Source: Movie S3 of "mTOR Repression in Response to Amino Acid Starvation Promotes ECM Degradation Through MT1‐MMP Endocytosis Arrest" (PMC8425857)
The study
The authors culture human breast and pancreatic tumour cells with or without nutrients and examine how this affects breakdown of the surrounding matrix, mTOR signalling and clathrin-mediated endocytosis.

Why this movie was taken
It follows clathrin-coated pits and TKS5 together at the plasma membrane of live MDA-MB-231 breast cancer cells plated on cross-linked gelatin (not labelled, not visible). Upper row: complete medium (CM). Lower row: EBSS, a medium lacking amino acids and serum. Columns, left to right: µ-adaptin-mCherry, a subunit of the clathrin adaptor AP-2 that marks coated pits (grey; red in the merge); TKS5-GFP, a scaffold protein of invadopodia, the matrix-degrading cell contacts (grey; green in the merge); merge. Imaged by TIRF microscopy, which shows only the cell surface next to the gelatin, every 5 s for 5 min (clock in min:s). Yellow arrows and a magenta asterisk were added by the authors. Scale bar length is not stated.

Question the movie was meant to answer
How do coated pits and TKS5 structures behave over time, and in relation to each other, in the two media?

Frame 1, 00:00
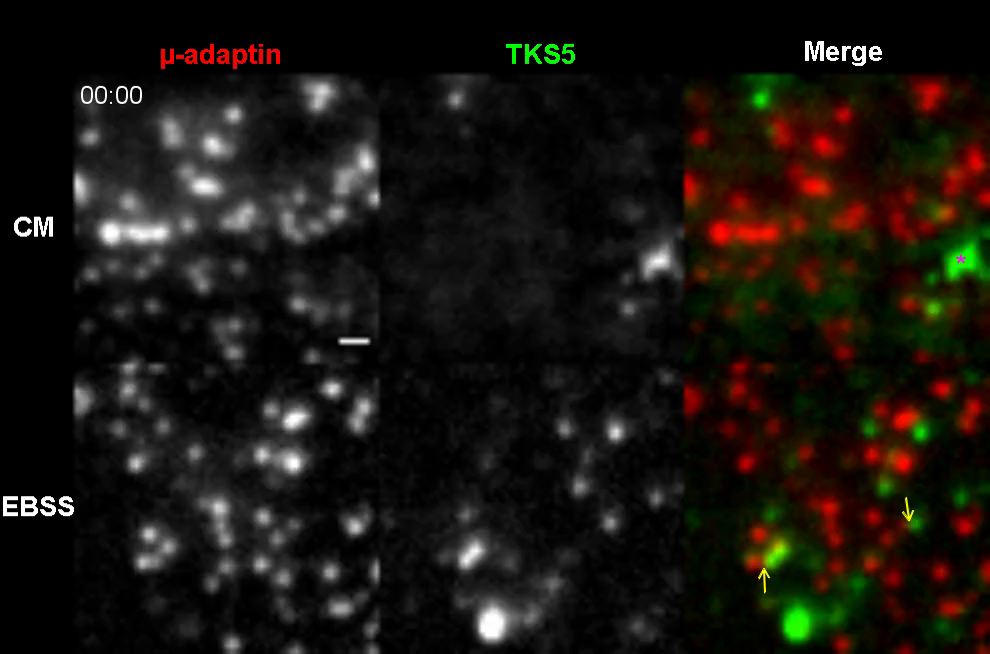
At the surface these breast cancer cells press against gelatin, two machineries share the membrane. AP-2 binds PI(4,5)P2 and cargo receptors and recruits clathrin; the resulting pit normally grows, pinches off with dynamin and loses its coat, typically within about a minute or two, whereas flat, adhesive clathrin plaques can last many minutes. TKS5 binds phosphoinositides through its PX domain and, through its SH3 domains, gathers actin regulators at invadopodia, where proteases such as MT1-MMP are delivered to cut matrix. Clathrin-mediated endocytosis can retrieve MT1-MMP, so the two systems may be functionally linked. The experiment asks whether removing amino acids and serum, which is expected to lower mTORC1 activity, changes their dynamics or their pairing.

At the start, both cells carry many AP-2 sites. The fed cell also has bright elongated ones, either plaques or pits too close to resolve. Its TKS5 is mostly diffuse, with one large irregular assembly (asterisk), probably an invadopodium, and a few small spots. The starved cell has more discrete TKS5 spots, several touching or partly overlapping AP-2 sites (arrows), while its largest TKS5 body has no obvious AP-2. One still cannot separate lasting association from chance proximity, or show whether matrix is being degraded.

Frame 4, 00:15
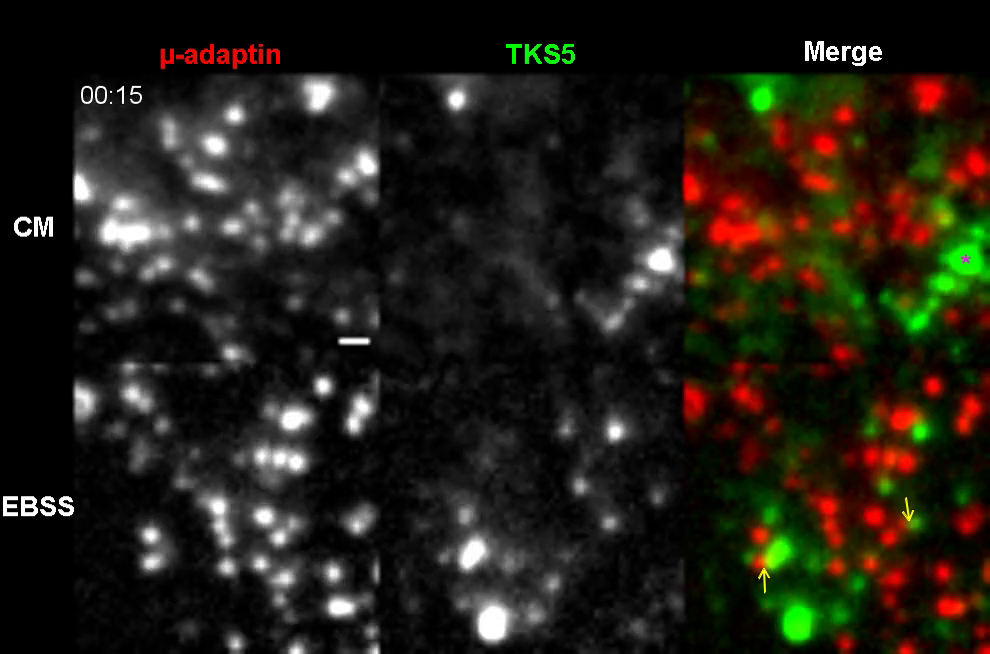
TKS5 behaves differently in the two cells over these 15 seconds. In the fed cell the marked assembly keeps its place while its outline changes every few seconds, and from about 10 s a bent chain of TKS5 spots forms beside it, clear by 15 s. This could be TKS5 recruited to newly made phosphoinositide patches or remodelling actin, or TKS5-bearing membrane entering the TIRF zone. Such restlessness does not argue against an invadopodium: in melanoma invadopodia bleached TKS5 recovers with a half-time of about 6 s [PMC10006204], so a fixed contact can renew its scaffold between frames. Close to the assembly TKS5 also gathers at an AP-2 site between 5 and 15 s, a clear overlap in this cell. In the starved cell, most TKS5 spots hold their positions, as expected of anchored scaffolds.

AP-2 sites mostly persist in both cells. By the left arrow, however, the AP-2 site overlapping TKS5 fades while TKS5 and two neighbouring AP-2 sites remain, probably a pit internalising or disassembling beside a more durable TKS5 structure. The general brightening at 15 s affects both markers and is probably optical, not recruitment.

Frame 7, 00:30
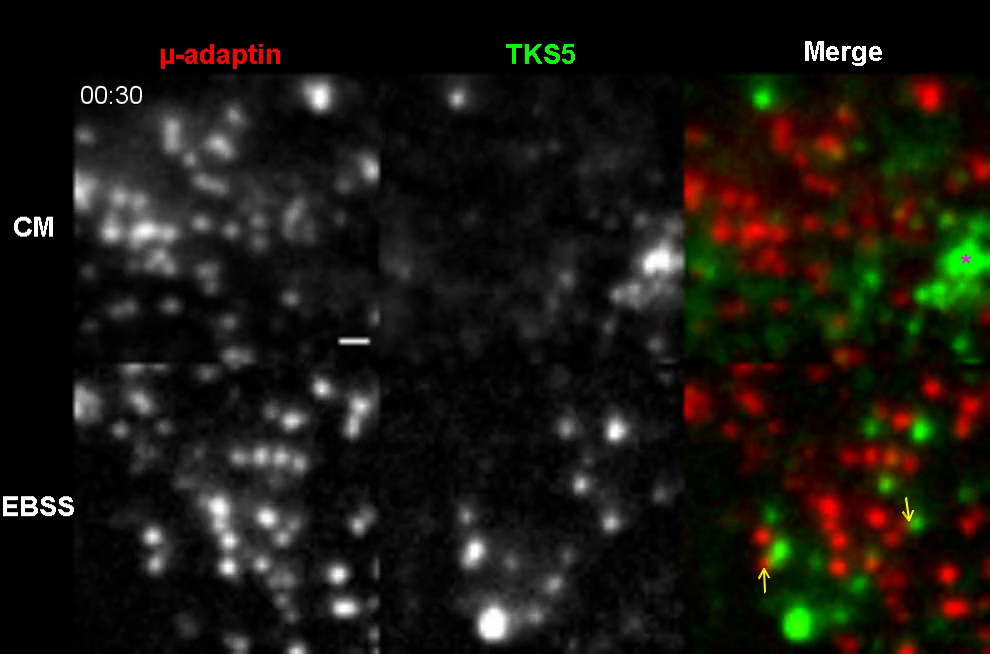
In the fed cell, TKS5 dismantles the side chain almost as fast as it built it. The chain straightens at 20 s, is reduced to a couple of spots at 25 s and is gone as a line by 30 s, while the marked assembly keeps a bright core and spreads into a ragged fringe. TKS5 therefore probably exchanges quickly around a more durable centre, on short-lived actin or a phosphoinositide-rich membrane fold; a tubule leaving the TIRF zone would look similar. No row of AP-2 sites follows the chain, arguing against a clathrin-coated origin.

The AP-2 site that TKS5 had joined next to the assembly fades to less than half its signal by 25-30 s, while weaker TKS5 stays there. The overlap thus lasts some 20 s, short enough for a pit that internalised or an aborted coat. Other AP-2 sites nearby fade too, and the fed cell's dense elongated cluster partly resolves into separate spots, so at least part of it is crowded sites, not one continuous plaque.

In the starved cell, TKS5 spots stay anchored. AP-2 still turns over there: a fourth site joins a row of three. The two AP-2 sites near the left arrow persist beside TKS5, though without clear full overlap.

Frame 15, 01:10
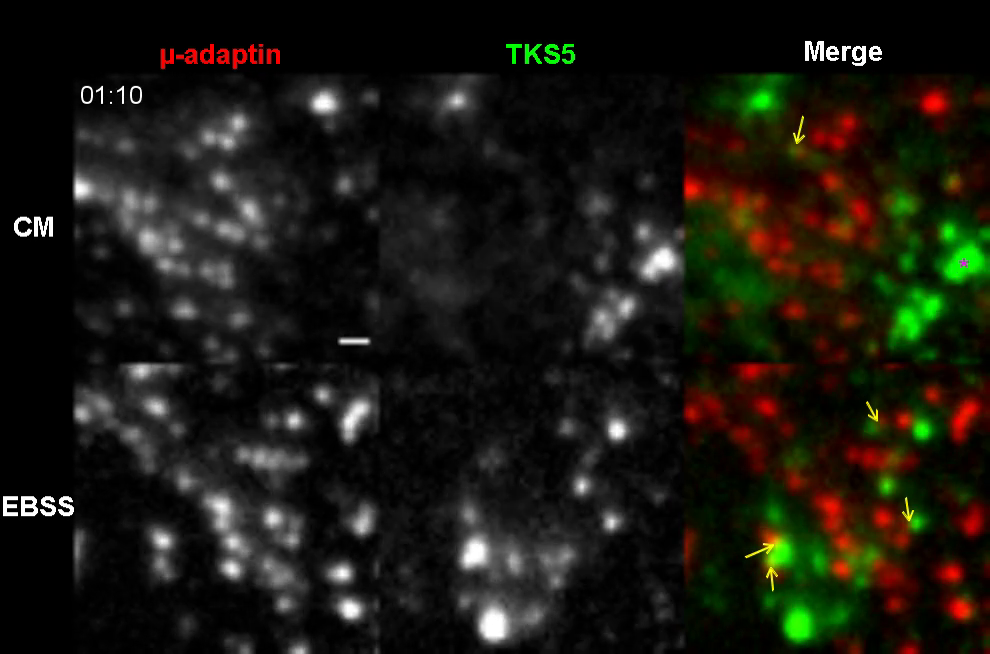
In the fed cell, TKS5 is splitting its assembly while AP-2 leaves the membrane around it. At about 40 s the ragged fringe draws into a curved arm still joined to the marked core; by 45-50 s the arm detaches as a patch, and by 70 s it is a distinct, still changing cluster, while the core stays put. Actin-driven fission of a TKS5 scaffold is a plausible cause, as is moving TKS5-bearing membrane. Unlike the earlier chain, this offshoot lasts. AP-2 signal around core and offshoot falls to about half its 30 s level, though it holds steady in the opposite half of the field and local TKS5 has risen little, so coats are being lost or displaced here, or this membrane is lifting. AP-2 and TKS5 overlap only weakly and briefly nearby: a faint shared spot at 45-55 s gives way to mainly TKS5 by 65 s.

In the starved cell, the main TKS5 spots remain anchored, while fainter TKS5 gathers between them. The AP-2 pair by the left TKS5 spot slides towards it: the upper site's distance from that spot has halved since the start, so their edges now overlap, and the lower site slips along its underside. Other AP-2 sites shift the same way but less, so drift explains only part. Cortical flow or lateral movement of the coats could do the rest.

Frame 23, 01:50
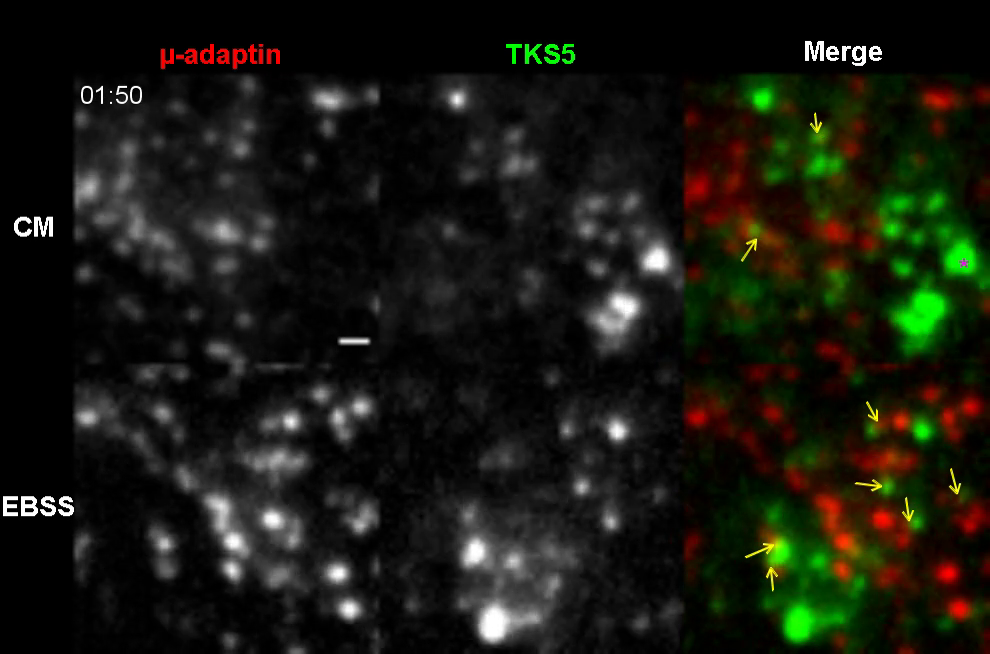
In the fed cell, TKS5 is now building new assemblies as well as reshaping old ones. A small cluster appears by 85 s, where AP-2 had already fallen to less than half its starting level, and becomes several spots by 110 s, while a loose array of spots forms beside the marked core. The offshoot meanwhile condenses into a compact, bright mass. Scaffold recruitment to new phosphoinositide or actin patches probably explains this, though membrane settling into the TIRF zone could contribute. The core dims at 85-90 s and then recovers in the same place. AP-2 in the crowded field dims by about a quarter and rearranges, with the number of sites across the cell hardly changed; the starved cell's AP-2 dims far less, so this is not simply shared bleaching. The fed cell's arrowed overlaps come and go within tens of seconds.

In the starved cell, TKS5 spots stay anchored and the left AP-2 pair moves closer still, its upper site now lying against TKS5. AP-2 is not frozen: an elongated structure breaks into separate spots. New arrows mark only faint contacts, so stable proximity still does not prove binding.

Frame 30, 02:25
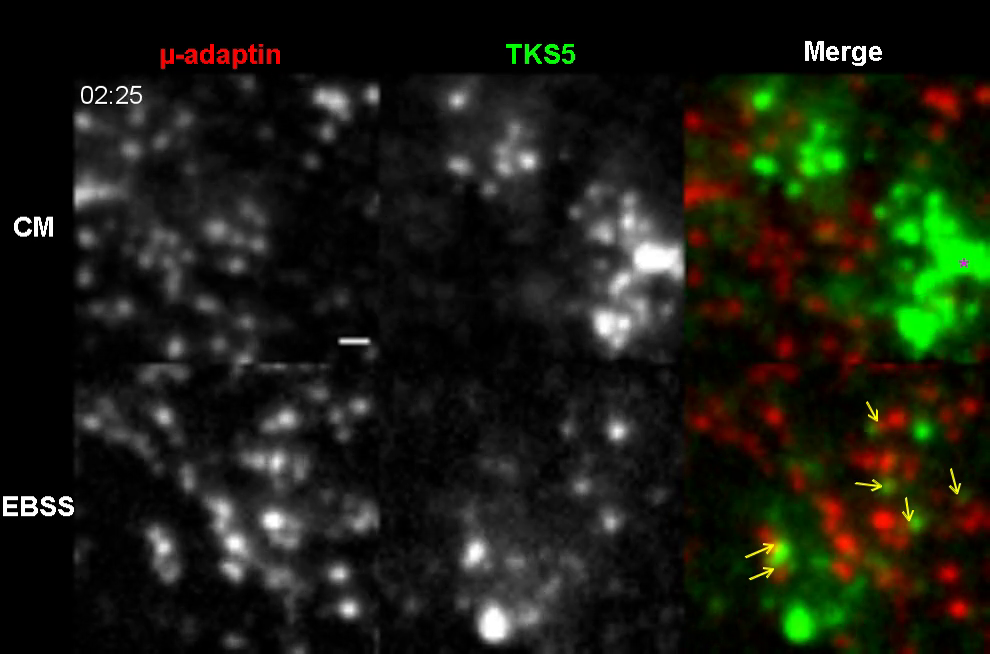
In the fed cell, TKS5 is now accumulating and linking its assemblies. The marked core extends into a broad bar from about 130 s, the array beside it gains spots, and by 145 s a crooked string of TKS5 bridges the core and the offshoot. The separation I likened to fission was therefore not final; the clusters probably belong to one actin- or phosphoinositide-rich domain through which TKS5 redistributes, although the light microscope cannot show true continuity. The newer cluster tightens at 130 s, then opens into several bright spots. AP-2 does not rise with this growth and stays sparse inside the TKS5 domain, arguing against coated pits building it. Elsewhere, AP-2's crowded field breaks into scattered spots.

In the starved cell, the main TKS5 spots stay put, but the largest body loses its side extension and a neighbouring spot fades, so anchored cores have a labile periphery. The left AP-2 pair merges into an elongated patch still bordering TKS5: durable contact, possibly plaque-like.

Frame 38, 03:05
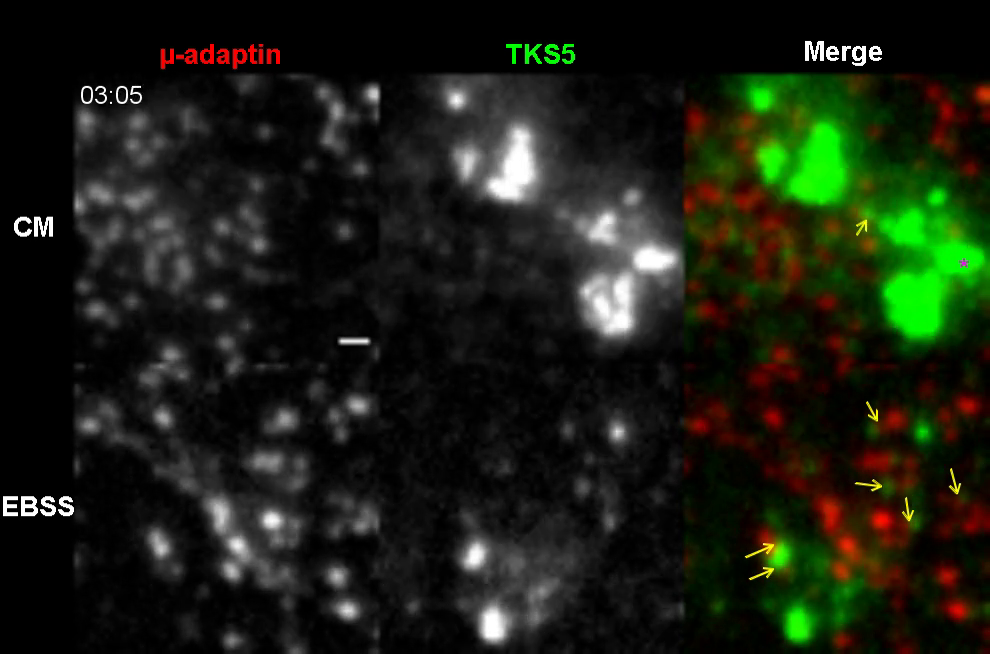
In the fed cell, TKS5 shifts from scattered recruitment to consolidation. The newer cluster gathers its separate spots into a few bright bodies by 165-170 s, then fuses and brightens into a dense mass by 185 s. The offshoot enlarges into a lobed, partly hollow assembly, while the array beside the core contracts and the bridging string disappears, so that link was transient. TKS5 probably clusters on expanding actin or phosphoinositide patches, drawing on cytosolic and neighbouring pools; membrane pressing closer to the gelatin could add brightness. The hollow form recalls TKS5 around an actin core, but without an actin marker this is a guess. AP-2 shows no matching rise: its elongated edge structure breaks up, and the newly arrowed overlap is a faint spot between assemblies.

In the starved cell, the two main TKS5 bodies stay anchored. Smaller arrowed spots weaken: the one farthest from these bodies sinks to near background, whereas the one under the horizontal arrow dims without moving and remains detectable. Not every TKS5 site there is equally durable, although bleaching may contribute. The left AP-2 patch dims in its lower part yet still borders TKS5.

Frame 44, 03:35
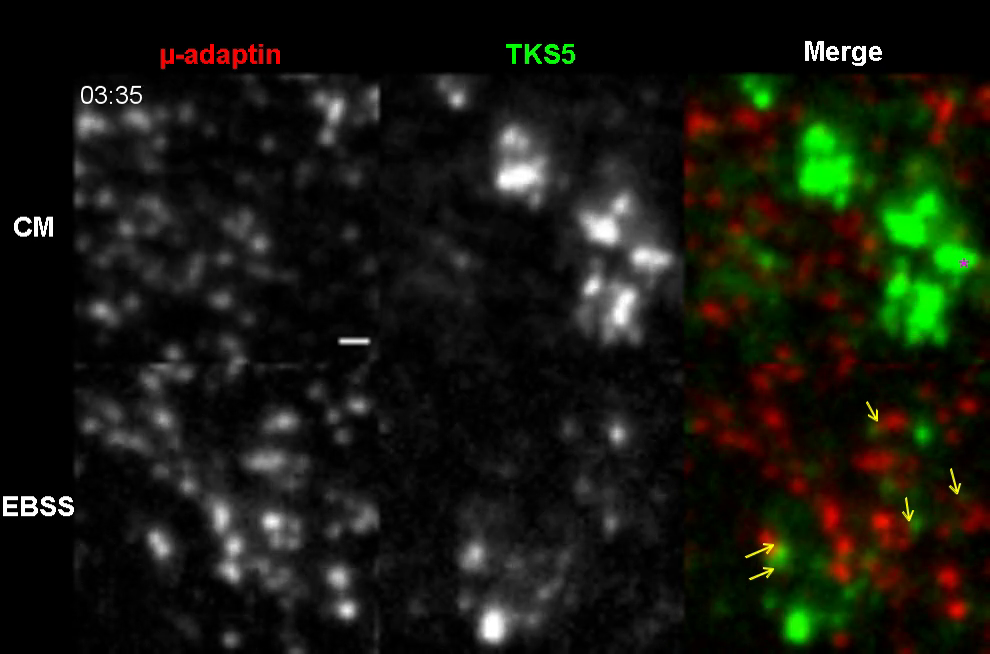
In the fed cell, TKS5's consolidation reverses. The newer cluster is still dense at 190 s, then narrows, loses its satellite spot by 200 s and breaks into lobes. The offshoot brightens and nearly merges with the core and array at about 195-200 s, then fragments into short strips by 215 s, while the array persists as a compact lobed body. The hollow form I likened to TKS5 around an actin core was therefore fleeting. TKS5 is probably cycling between assembly and dispersal as actin or phosphoinositide patches turn over, though membrane lifting from the gelatin could also dim it. AP-2 neither gathers at the fragmenting clusters nor outlines them, so coated pits are unlikely to be removing this TKS5 in bulk.

In the starved cell, the largest TKS5 body holds, but the left spot dims markedly after about 205 s without moving. Its neighbouring AP-2 patch persists, so anchored TKS5 can still lose molecules, and this AP-2 structure apparently does not need a constant TKS5 level.

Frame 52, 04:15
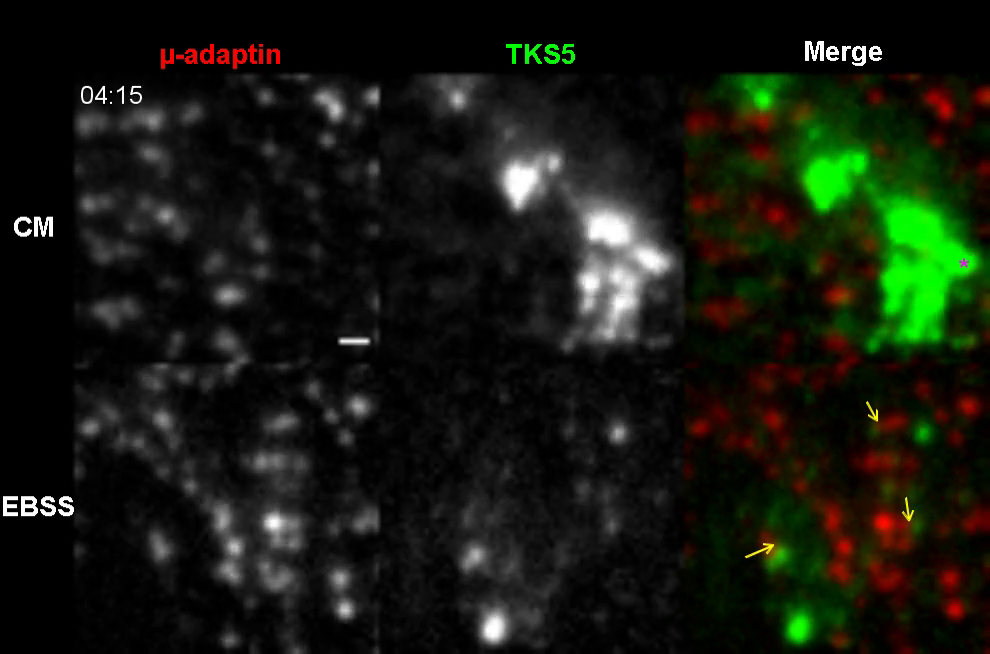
In the fed cell, TKS5 rebuilds its linked domain as the newer cluster shrinks. By 230 s the array, marked core and offshoot have closed most of the gaps between them. By 250-255 s the offshoot has become a mesh of parallel strips with a thin foot along its lower edge. The newer cluster loses its upper lobe between 240 and 250 s and condenses into one compact body. TKS5 is probably redistributing among neighbouring actin- or phosphoinositide-rich patches, and the strips might follow actin bundles or membrane folds; no actin marker tests this. A faint TKS5 thread crosses the AP-2 field around 230 s, then disappears. AP-2 brightens across the fed cell's field at 240-245 s, to about double, and falls back by 255 s. TKS5 does not follow and the starved cell shows no such pulse; brief AP-2 gathering or a focus change in this channel could explain it. Even then no coated sites fill the rejoined domain, though one site nearby stays bright.

In the starved cell, the largest TKS5 body holds and the left spot remains, so its earlier dimming did not become disassembly. The neighbouring AP-2 patch fades but stays in contact, while the diffuse TKS5 between anchored spots thins. Durable position therefore coexists with changing protein content.

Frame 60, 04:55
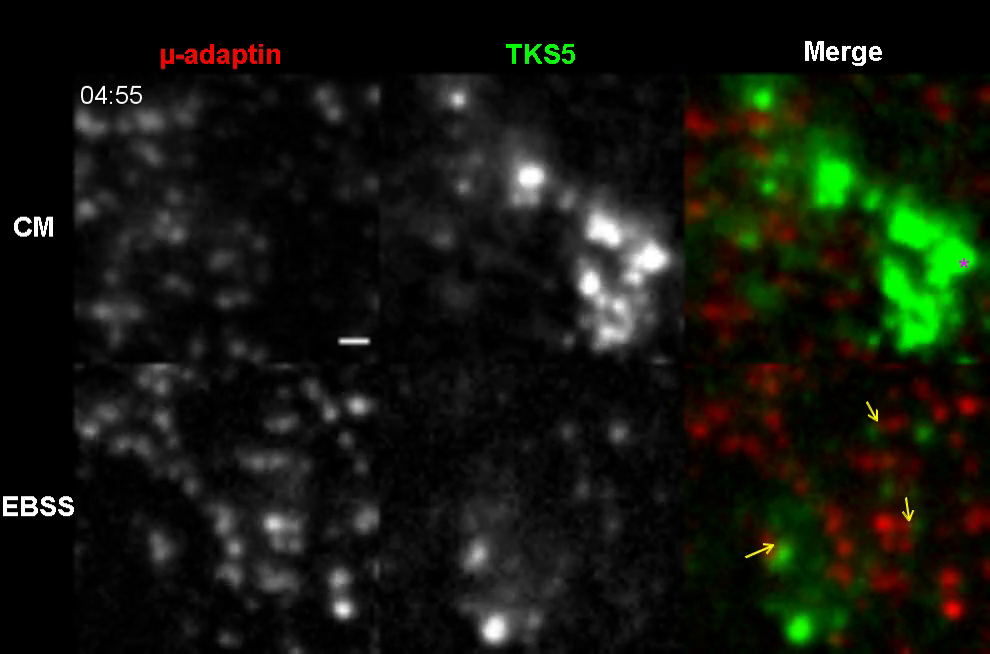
In the fed cell, TKS5 keeps remodelling its linked domain without dissolving it. The parallel strips merge into a lobed mass by about 270 s, so they were not a stable template. Gaps then reopen, leaving a slanting band at 290 s and separate lobes by 295 s. The newer cluster stays compact, and small TKS5 spots appear between it and the array and inside the AP-2 field. Local turnover of actin or phosphoinositide patches could explain both changes. The AP-2 site that had brightened near the domain fades, and no AP-2 replaces it at the splitting lobes. AP-2 also dims across the field around 270-280 s and then partly recovers, which may be focal.

In the starved cell, the largest TKS5 body and the left spot hold, the latter still beside its AP-2 patch. Diffuse TKS5 around them returns, and the long-standing TKS5 spot by the upper arrow, now much weaker than at first, flickers in place next to a persistent AP-2 site. Starved contacts thus last for minutes while fed-cell overlaps are fleeting, but with one cell per medium this remains a correlation, without evidence of binding or matrix degradation.

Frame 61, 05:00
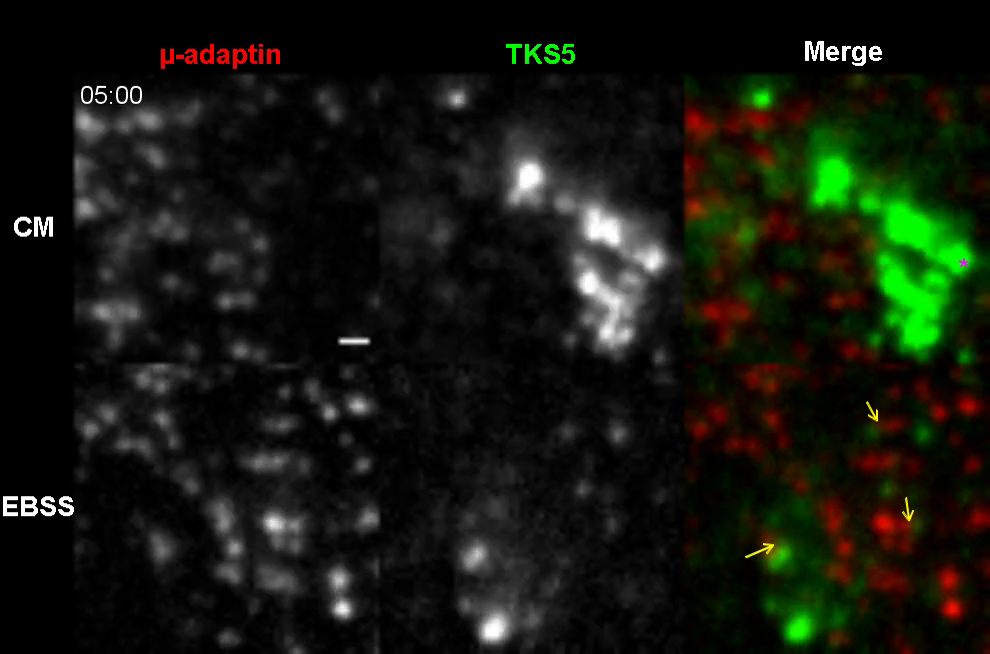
In the last 5 s, the fed cell's TKS5 goes on rearranging inside its linked domain. The array and marked core form one slanting band, separated by a dark cleft from the offshoot, whose lobes join into a continuous strip. TKS5 beside the core thins, so the scaffold is probably being redistributed among neighbouring actin- or phosphoinositide-rich patches, though a change in membrane height could contribute. The newer cluster and the small spot beside it persist, but the TKS5 spots that had just appeared in the AP-2 field are gone, so these were short-lived. AP-2 sites still do not fill the cleft or the domain.

In the starved cell, the largest TKS5 body and the left spot hold, the left one still bordering its AP-2 patch, and the faint TKS5 by the upper arrow remains next to AP-2. The movie thus ends with two contrasting arrangements. The fed cell has a large TKS5 domain that kept its site and gained more than fourfold in TKS5 signal, restless inside but largely free of AP-2, as expected of an invadopodium growing in place. The starved cell has a few small anchored TKS5 sites keeping AP-2 neighbours. Whether the two proteins interact there, or matrix is cut, remains untested here.

